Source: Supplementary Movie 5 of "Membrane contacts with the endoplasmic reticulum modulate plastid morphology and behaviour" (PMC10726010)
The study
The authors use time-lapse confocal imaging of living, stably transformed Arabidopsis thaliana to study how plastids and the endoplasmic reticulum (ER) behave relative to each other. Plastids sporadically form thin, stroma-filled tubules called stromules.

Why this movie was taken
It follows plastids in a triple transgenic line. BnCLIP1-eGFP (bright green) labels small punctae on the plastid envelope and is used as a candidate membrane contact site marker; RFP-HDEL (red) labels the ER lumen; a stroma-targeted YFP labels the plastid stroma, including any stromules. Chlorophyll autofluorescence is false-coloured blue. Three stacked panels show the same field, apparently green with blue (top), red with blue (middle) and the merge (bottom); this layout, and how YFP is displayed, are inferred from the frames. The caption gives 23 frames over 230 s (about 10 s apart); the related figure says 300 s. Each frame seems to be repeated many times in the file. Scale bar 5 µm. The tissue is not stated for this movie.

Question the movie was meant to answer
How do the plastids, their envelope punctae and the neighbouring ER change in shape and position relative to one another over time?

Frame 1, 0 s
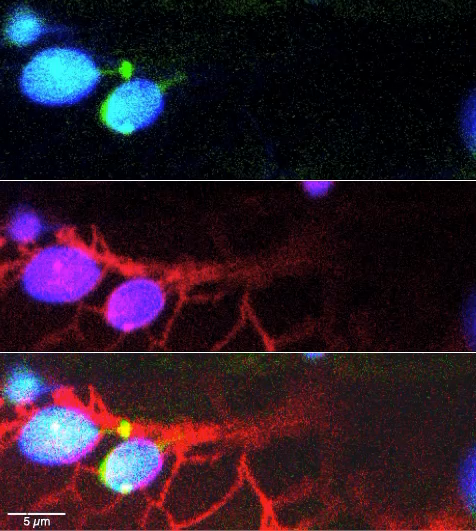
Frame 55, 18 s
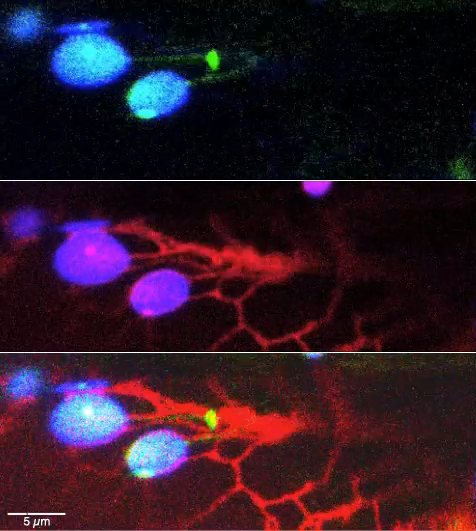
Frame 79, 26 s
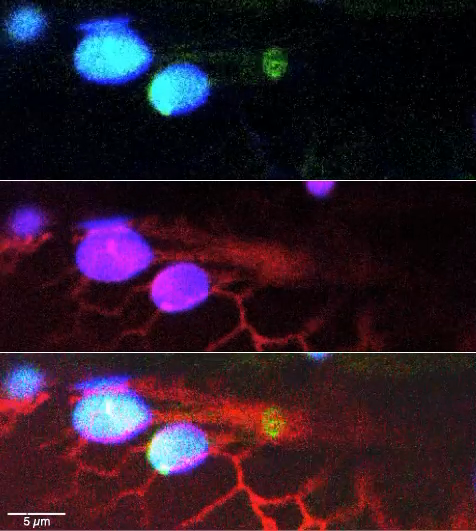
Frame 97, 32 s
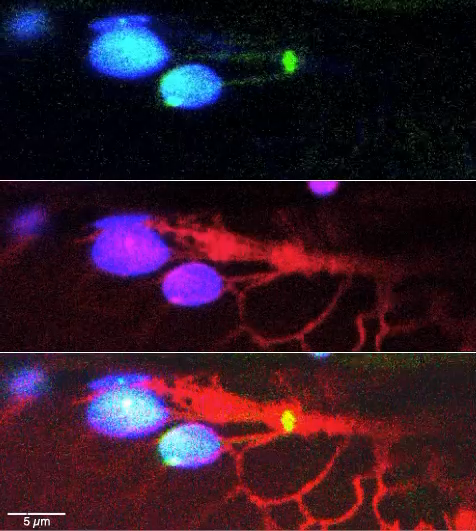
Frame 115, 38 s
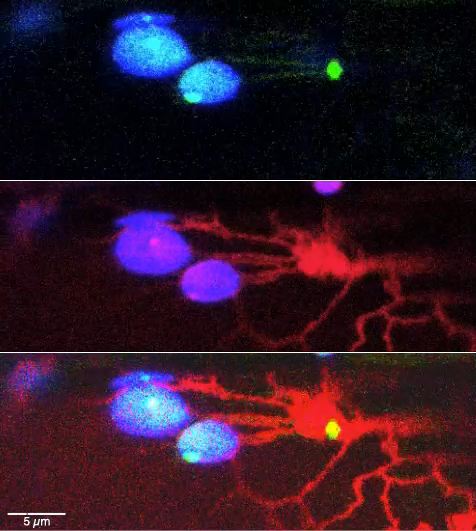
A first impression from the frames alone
The puncta-tipped plastid travels tip first, overtakes its neighbour, then stops when its tip is lost. Seen: the puncta runs ahead to a gap of about 12 µm by 38 s. The body then closes that gap until the tip snaps back at about 108-116 s. The larger plastid starts roughly 6 µm behind the smaller one and draws level by about 84-100 s, covering several micrometres more ground. After the tip retracts, both bodies only creep. Inference: a gripped stromule tip may help haul or guide its plastid. Streaming on a shared track could give the same order of events, and the smaller plastid slows at about the same time.

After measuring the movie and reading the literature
Plastid slows before its leading tip snaps back
In the one recoil filmed here, a plastid that had followed its long, dot-tipped tubule was already moving before the tip shot ahead and had already slowed before the tip snapped back, so losing the tip did not stop it; what moved it was not tested.

What moved this plastid cannot be tested here: no stromule is cut, no cytoskeleton is labelled, and no plastid clearly lacking a stromule serves as a control. What can be tested is the order of events, in one plastid and one recoil.

Two plastids cross an Arabidopsis cell, and the larger carries a bright envelope dot on the end of a thin tubule. The first reader saw the dot run ahead, the plastid follow and overtake its neighbour, then stop when the tip was lost. Most of the choreography is real. The file contains 115 exposures about 2 s apart. The dot sits 5.7-5.9 µm from the plastid centre until 12 s, shoots out at up to 1 µm/s to about 17 µm by 40 s, and recoils at 108-116 s. The larger plastid covers 22.7 µm against 16.1 µm, but draws level only at about 112 s. The dot is not lost; it stays on the front pole.

The claimed stop at tip loss fails in this one event. Both plastids are accelerating before the dot runs ahead. The larger falls below half its last peak speed by about 94 s, 14 s before recoil, and recoil adds no step: 0.116, 0.082, then 0.055 µm/s. The two plastids' speeds correlate at 0.85-0.89, better than either does with the dot, and a third, blurred plastid follows a similar course.

A shared stream or track is my best guess, at only about 50%. Against it, ER flow in the strand ahead is often slower than the plastid (0.13-0.14 against 0.27-0.30 µm/s at 48-54 s), the lower ER hardly moves, and one background plastid stays still. Favouring towing, the larger plastid's speed trails the dot's by about 8 s and exceeds its neighbour's at 16-56 s. The neighbour has its own forward stromule, so it is no control.

Tip-first travel appears in 0 of 2 other movies with a moving, dot-bearing stromule: in Movies 2 and 6 the body moves away from the dot during the 31 s tracked. Movie 4, mostly without visible stromules, was mixed and unreliable.

Fig 4 uses this movie for stromule extension and retraction and attributes recoil to a break with the ER, which I could not test. Body travel and timing are not plotted, though ER contacts are said to affect plastid movement. Plastids following and being pulled by stromules were reported by Kumar et al. 2018 (PMC5815851). The proposed phenomenon is already known; what remains is one timing detail.

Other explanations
(1) The gripped stromule tip hauls or guides L, ~25%. For: tip leads and body closes on it; body velocity lags tip velocity by ~8 s (r = 0.73); the L-minus-S speed difference correlates with stromule length (r = 0.52, autocorrelated); ER flow is slower than L; stromule-directed movement is published (PMC5815851). Against: the body moves before the tip runs ahead and slows before release; no step at recoil; S and the third plastid have similar histories; at 64-80 s the stromule is still 12-13 µm but L and S go at nearly equal speed; 0 of 2 other movies show a plastid moving toward its puncta. Slackening of tension before the visible recoil could still rescue it: the tip itself had nearly stopped by 84-92 s.

(2) Towing acts on both plastids, since S also has a forward stromule, ~15%. For: both stromules run along the same strand, and S's visibly shortens at ~90-104 s as S slows. Against: S begins slowing at ~76-84 s, earlier. Automatic S stromule length failed, so the order is unresolved.

(3) L and S touch from about 84 s and brake each other, ~7%. They abut in the frames, but the third plastid slows too.

(4) Artefact (drift, focus, splicing), ~3%. One background plastid stays fixed and frames are evenly repeated; focus changes alter brightness, not centroids by 20 µm.

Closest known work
Nearest: PMC5815851 (Kumar et al. 2018 eLife; opened, passages). Stromule direction correlates strongly with direction of chloroplast movement in N. benthamiana epidermis; rapid pulling of the body by a single stromule, and minimal movement when two stromules oppose, are described; whether stromules guide or drive is left open. Same: a plastid following its stromule. Differs: no CLIP1/ER marker, different species. Left as new: only that in one plastid the body slowed ~14 s before its tip recoiled, which is a detail, not a new phenomenon.

PMC5498514 (Erickson et al. 2017; opened, passages): stromules pulled out of stationary plastids by nuclear movement; some plastids follow, one stays and loses its stromule. Related to stromules lengthening through relative movement, as in Movies 2 and 6.

PMC13680970 (J Cell Sci; search summary only, not opened): tests indirect coupling and flow as drivers of organelle movement.

PMC5995270 (envelope protein patches stochastic relative to stromules; search summary only, not opened).

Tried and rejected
- Automatic length of S's forward stromule: failed its positive control (zeros at 36-64 s where the stromule is visible), discarded.
- ER intensity at the tip across recoil: discarded, red panel sampled with an unverified vertical offset. The paper's 'ER break' claim is therefore not tested.
- Movie 4 direction test, without and with drift correction: mixed signs (one fast plastid leads with cos 0.9-1.0, which favours puncta-led movement; another cos 0.6-0.7; others -0.7 to -1.0). Drift estimate and identity linking are poor, so it is not used either way.
- Movie 2 and 6 automatic puncta tracks are valid only to ~31 s; later values are frozen and ignored. In that window Movie 2's body moves ~3.5 µm right while the puncta shifts ~0.4 µm left; Movie 6's body moves ~38 px left while the puncta stays within ~6 px.
- Third plastid: position from the top rows of the panel, possibly contaminated by L; supporting evidence only.
- ER optical flow agreed with streaming in its general decline but not in magnitude; reported as evidence against.

